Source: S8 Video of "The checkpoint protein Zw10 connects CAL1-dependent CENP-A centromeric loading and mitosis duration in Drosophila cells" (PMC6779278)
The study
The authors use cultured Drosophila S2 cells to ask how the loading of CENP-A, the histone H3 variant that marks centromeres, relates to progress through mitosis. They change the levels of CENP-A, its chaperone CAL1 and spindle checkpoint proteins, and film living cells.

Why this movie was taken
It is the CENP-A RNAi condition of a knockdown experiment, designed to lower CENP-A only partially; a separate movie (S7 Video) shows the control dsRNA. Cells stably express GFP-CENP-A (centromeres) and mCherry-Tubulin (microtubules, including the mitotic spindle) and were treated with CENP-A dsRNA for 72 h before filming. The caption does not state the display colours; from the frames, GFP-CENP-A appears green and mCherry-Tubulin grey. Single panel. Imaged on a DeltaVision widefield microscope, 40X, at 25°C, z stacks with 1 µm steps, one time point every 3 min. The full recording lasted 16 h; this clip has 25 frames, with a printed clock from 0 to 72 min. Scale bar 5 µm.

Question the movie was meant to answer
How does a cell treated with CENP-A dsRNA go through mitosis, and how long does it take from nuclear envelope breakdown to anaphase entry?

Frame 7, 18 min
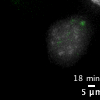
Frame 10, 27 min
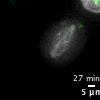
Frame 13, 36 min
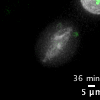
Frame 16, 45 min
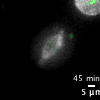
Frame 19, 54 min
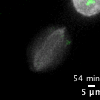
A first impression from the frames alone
A tubulin-dense clump starts on a GFP-CENP-A focus, then appears to move poleward and leave the centromere behind. In the frames, a tubulin-dense spot lies on or beside one of the brightest GFP-CENP-A foci near mid-spindle at 36-39 min. By 42 min the dense tubulin is roughly twice as close to the nearer pole, while a GFP focus stays near the middle. By 45 min the clump has become a thick half-spindle mass. Established: Drosophila kinetochores can initiate kinetochore fibres, whose outer ends are then carried to the pole. Inference: this may be a kinetochore-built fibre being incorporated, rather than the extra centrosome the notes favour. If so, a centromere with little CENP-A can still build a fibre. Spindle rolling could also move the clump.

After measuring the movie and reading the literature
Bright spindle clump only seems to move poleward
In one fly cell low in the centromere protein CENP-A, a bright knot of spindle fibres overlaps a centromere in one frame and a bright knot lies nearer the pole three minutes later, but the overlap is no better than chance at that height in the spindle and nothing shows that the two knots are the same.

The claim needs three tests. Association of the clump with a centromere was run and came out against it. Identity of the clump between frames cannot be settled at 3-min sampling without z-stacks. Dependence on low CENP-A cannot be tested: there is one RNAi cell, and one event.

Fly kinetochores can grow their own microtubule bundles, whose outer ends are gathered at the poles. The first reader proposed that a centromere with little CENP-A did this here.

Seen: a tubulin-dense spot lies near mid-spindle at 36-39 min and at 39 min shares a pixel with a GFP focus. At 42 min the densest spot is 9 px from the nearer pole instead of 16 px, then 10 px at 45 min, while a GFP focus remains central.

The centromere link fails. All foci sit mid-spindle, so any mid-spindle spot is likely to touch one. Against pixels at the same height, 14% match or exceed the GFP at 39 min and 32% at 36 min; of 33 internal tubulin peaks, 0 reach the top tenth, with 3.3 expected. A mid-spindle spot was also present at 30 min without notable GFP.

The movement is ambiguous. At 30-36 min a second dense bundle lies in the nearer half-spindle at the height where the 'moved' clump appears. It is lost at 39 min and a dense spot appears at 42 min on the other side. The side asymmetry of that half reverses from +0.167 to -0.187, though the other half does not reverse cleanly, so rearrangement is as good as turning. The middle widens from 11 to 16 px. Published S2 flux covers 9 µm in 3 min, against an 8.6 µm spindle.

The sequence repeats in 0 of 5 other clips; S3, S5, S6 and S9 cannot test it fully. In S7 a dense spot holds its place for three frames, then is lost. One S9 control cell has a side bundle that changes position. Bundled S2 spindles are normal by electron microscopy.

Fig 4C appears to show this cell but skips about 21-51 min; S5 Fig has no spindle images of it. The passages read do not discuss the clump. The mechanism is known: PMC9323100 is nearest. What would be new, its operation at low CENP-A, is not shown.

Judgement, inferred: 70% separate bundles rearranging or turning, 18% a kinetochore fibre, 8% an extra organising centre, 4% artefact. Side result: the 5 µm bar is 7 px in the four 40X clips checked, about twofold too short if my assumed camera pixel is right.

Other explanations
1. Kinetochore-built fibre gathered to the pole (about 18%). For: same-pixel overlap at 39 min; the clump then lies between that focus and the pole; mechanism established in S2 cells. Against: overlap not above chance at matched height (14%; 0 of 33 peaks in the top 10%); a mid-spindle spot 9 min earlier; ambiguous identity; 1 event.
2. Extra centrosome or acentriolar focus joining a pole (about 8%). For: no two bright asters seen around nuclear envelope breakdown, unlike S5, S6, S7. Against: no aster around the clump; it spreads into a band by 45-51 min. Untested: no centriole marker.
3. Focus, noise or display artefact (about 4%). Sharpness is 5.29, 4.02, 5.08 at 36, 39, 42 min, so a focus change may contribute to the upper bundle's loss at 39 min. Against pure noise: the spots have contrast 0.48-0.73 of median spindle signal in consecutive frames.

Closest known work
Nearest: PMC9323100 (opened, passages). S2 cells; bundles emanate from Cid-marked kinetochores, coalesce into clusters/asters with Asp at minus ends and centromeres around them, and form bipolar spindles. It summarises Maiato et al. 2004 (not opened, not found in my search): k-fibres form from unattached kinetochores and become oriented toward poles. Same: the proposed mechanism. Differs: marked structures, mostly after colcemid. It also cites elongated prometaphase-like spindles after Cid depletion. Left as new: only whether a centromere low in CENP-A does this, which this movie does not show.
PMC6003134 (opened, passages): electron microscopy of S2 spindles; microtubules mostly in bundles with lateral associations. Differs: fixed.
PMC3080273 (opened, passages): S2 flux rate, showing 3-min tracking is unsafe.
PMC4042853 (abstract only): microtubules nucleated at kinetochores in fly spermatocytes.

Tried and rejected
GFP at the clump against all spindle pixels: looked significant at 39 min (2%), but not after matching axial height (14%) or over 33 peaks. Internal contrast against five clips: main mean 0.51, others 0.30-0.60 among those fully printed; in S5 and S6 it picks broad half-spindle peaks, so it does not discriminate. Rigid spindle turn: nearer half reverses side, other half does not do so cleanly. Whole-cell half-turn rejected. S7 peaks: the strong internal ones have no GFP excess (fractions 0.42-0.63), two weak ones do (0.05, 0.04), without height matching, so GFP at weak tubulin bumps also occurs in control. Searches for k-fibre imaging under CENP-A depletion found no closer paper. Not possible here: z-stacks, faster sampling, centriole or outer-kinetochore marker, second RNAi cell.

